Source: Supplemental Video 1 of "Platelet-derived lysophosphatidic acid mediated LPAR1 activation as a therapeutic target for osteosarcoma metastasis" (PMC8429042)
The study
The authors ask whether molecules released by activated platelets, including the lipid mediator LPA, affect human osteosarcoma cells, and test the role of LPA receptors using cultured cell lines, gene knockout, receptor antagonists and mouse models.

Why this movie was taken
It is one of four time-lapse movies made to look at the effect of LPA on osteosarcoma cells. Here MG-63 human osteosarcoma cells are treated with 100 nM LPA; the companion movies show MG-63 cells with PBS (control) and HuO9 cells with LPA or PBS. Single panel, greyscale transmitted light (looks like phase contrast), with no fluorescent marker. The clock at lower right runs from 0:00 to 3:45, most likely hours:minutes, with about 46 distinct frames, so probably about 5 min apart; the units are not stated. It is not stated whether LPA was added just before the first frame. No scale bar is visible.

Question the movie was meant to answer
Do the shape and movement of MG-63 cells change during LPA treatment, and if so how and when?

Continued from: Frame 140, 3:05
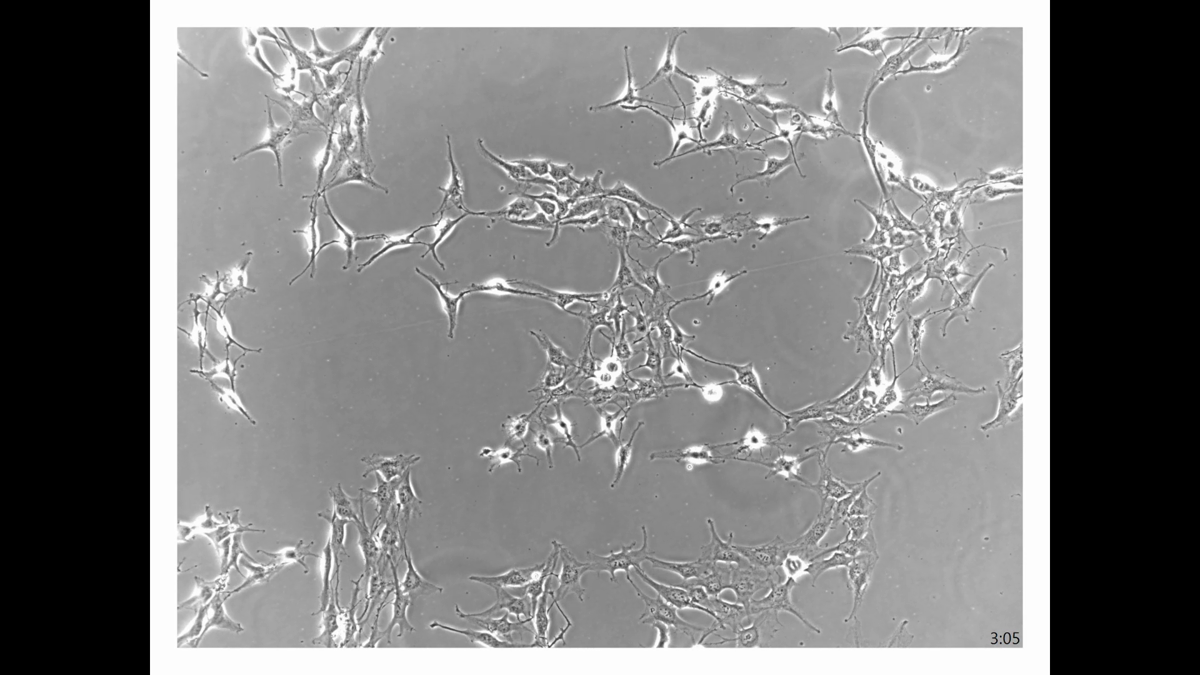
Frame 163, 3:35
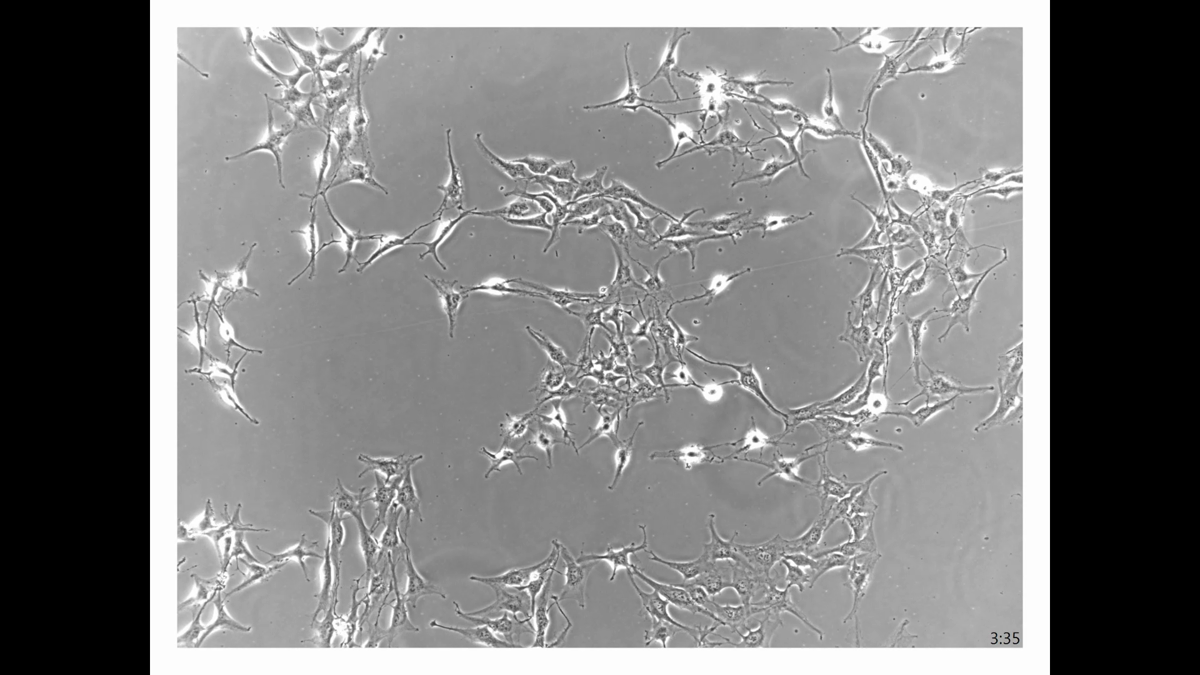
MG-63 cells largely hold their compacted, stretched form, and division again drives the fastest changes. The two neighbouring mitotic cells in the central network both divide by about 3:10, giving four dark-centred daughters that form a knobbly cluster until 3:20, then flatten from about 3:25. Blebbing, as cortical tension relaxes after cytokinesis, probably adds to the lobes; respreading argues against apoptosis. The rounded lower right cell splits by about 3:20, and its daughters are nearly flat by 3:35. Atop the right cord, a daughter of the earlier division spreads with a ruffled, fan-shaped edge by about 3:15, so these cells can still form a small lamella. Next to it, an oval cell shows a plate-like bar from about 3:05-3:10 and has separated into two by 3:35. At the cord's base, the neighbour of the recent daughters becomes fully round by 3:25-3:30 and is probably entering mitosis.

Interphase cells lengthen fine processes modestly at several free edges, including the top left group and right cord. In the upper right island, the upper of the two recent daughters compacts again into a bright body ringed by radiating fibres. So soon after dividing, this is more likely contraction or failed spreading than a new mitosis. Tension and narrow protrusion thus persist with little net travel. The PBS movie lacks the earlier transition to this state, which favours a link to LPA but does not prove it.

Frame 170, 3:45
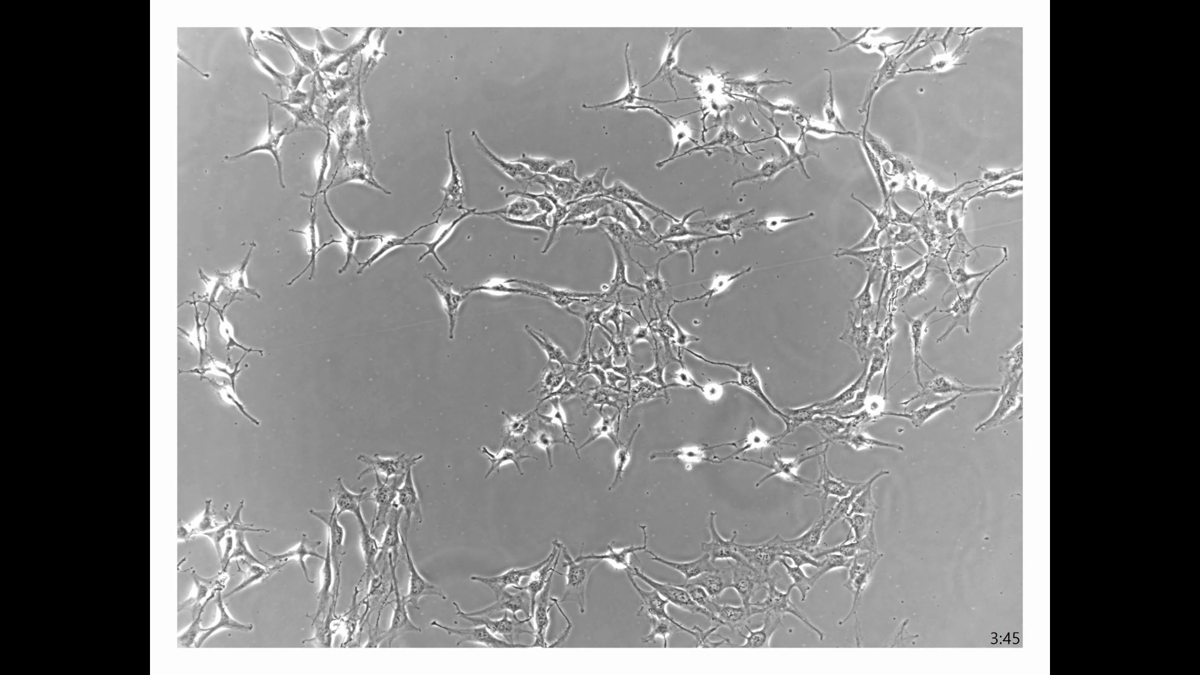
MG-63 cells end the movie compacted and still anchored, with only modest changes in these last ten minutes. The pair just separated on the upper right cord becomes an irregular, lobed cluster by 3:40 and is lower and more broken up by 3:45. This fits completed cytokinesis followed by cortical blebbing and early respreading. The cell at the cord's base stays round and undivided, probably still in mitosis. In the upper right island, the upper daughter of the 2:35 division stays compact amid radiating fibres, and a second body nearby remains raised and rounded. For the daughter, a new mitosis about an hour after the last is very unlikely, so contraction or poor respreading is the better reading; the second body could be either.

A few free tips, including the upper left arm of the upper central cord, creep outward slightly.

Overall, the cells pass through two phases: spreading that closes many internal gaps until about 0:40, then compaction and thinning of contacts while narrow processes persist or lengthen. Early Rac-type protrusion followed by dominant RhoA-ROCK tension could explain this sequence. The PBS cells do not go through it, but one field per condition and unlike starting shapes leave LPA's contribution likely, not proven.

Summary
MG-63 cells balance actomyosin tension against integrin adhesion and actin-driven protrusion; LPA receptors can shift this balance through Rho- and Rac-family signalling, neither of which is measured here. The cells respond in two phases. From 0:00 to about 0:40 they keep their cords but spread: ruffles appear at tips, most small gaps inside islands shrink, and some close. From about 0:45 this reverses, first in the upper right island. Bodies draw in, neighbours separate and contacts thin into strands by 2:05; by 2:35 many cells are compact, phase-bright bodies with fine anchored processes. Phase-bright area rises from about 0.8% of the field at 1:15 to 2.1% at 3:00, then levels off. Compaction is strongest in small islands and the lower strand, while the lower right island stays flatter. Some outer tips lengthen as bodies contract, and net travel is small. Cells divide throughout and most daughters followed respread, which argues against general adhesion loss or toxicity, although those in the upper right island spread poorly late on. Early Rac-type spreading followed by RhoA-ROCK contractility is plausible but untested; in ovarian cancer cells LPA does raise myosin light-chain phosphorylation and contraction [PMC10091871].

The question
Yes for shape: compare the filled islands at 0:40 with those at 0:00, then the opening networks at 1:40 and the compact, stellate cells at 3:05 and 3:45. Movement changes less. Bodies mostly stay within about a cell width of their starting places, but they reshape and shift faster than the PBS cells. Crude tracking gives a median of about 1.5 times the PBS displacement per hour, and cell texture changes more in 30 minutes throughout. In PBS, MG-63 cells divide too, but phase-bright area stays between 0.7% and 1.0% and the early gap closure is not seen. This supports an LPA effect without proving it. There is one field per condition, the addition time is unstated, and the PBS cells are sparser and already compact at 0:00. The faster reshaping is present from the first frames, so it could partly reflect density or starting state.

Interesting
1. Spreading comes before contraction. The main gap in the upper right island almost closes by 0:40, then reopens beyond its first size by about 1:10. LPA might act first through Gi-Rac, with Rho-driven tension winning later, or the later phase might be loss of the early signal as LPA is degraded or receptors desensitise. The sequence is clear, its cause unknown. Test by re-adding LPA at 1:30, with and without ROCK, Rac or LPA-receptor inhibitors.

2. Compaction is uneven. Small islands and the lower strand contract strongly, while the lower right island stays flatter (3:05, 3:45), and the largest opening in the right cord narrows instead of widening. Cell-cell contact, adhesion or receptor level may set sensitivity. Test by plating at controlled densities with LPA or PBS.

3. Processes appear to bridge separate islands: the two lower islands by about 2:05, and the top of the right cord with the group above it by 3:05. I am sure of the approach, less sure of true contact. Test with membrane and actin labels at higher magnification.

4. One bright cell beside the central network stays round throughout while neighbours divide and respread. It could be arrested in mitosis, poorly attached or dying; I am sure of its persistence, not its state. Test with a histone reporter and a viability dye.

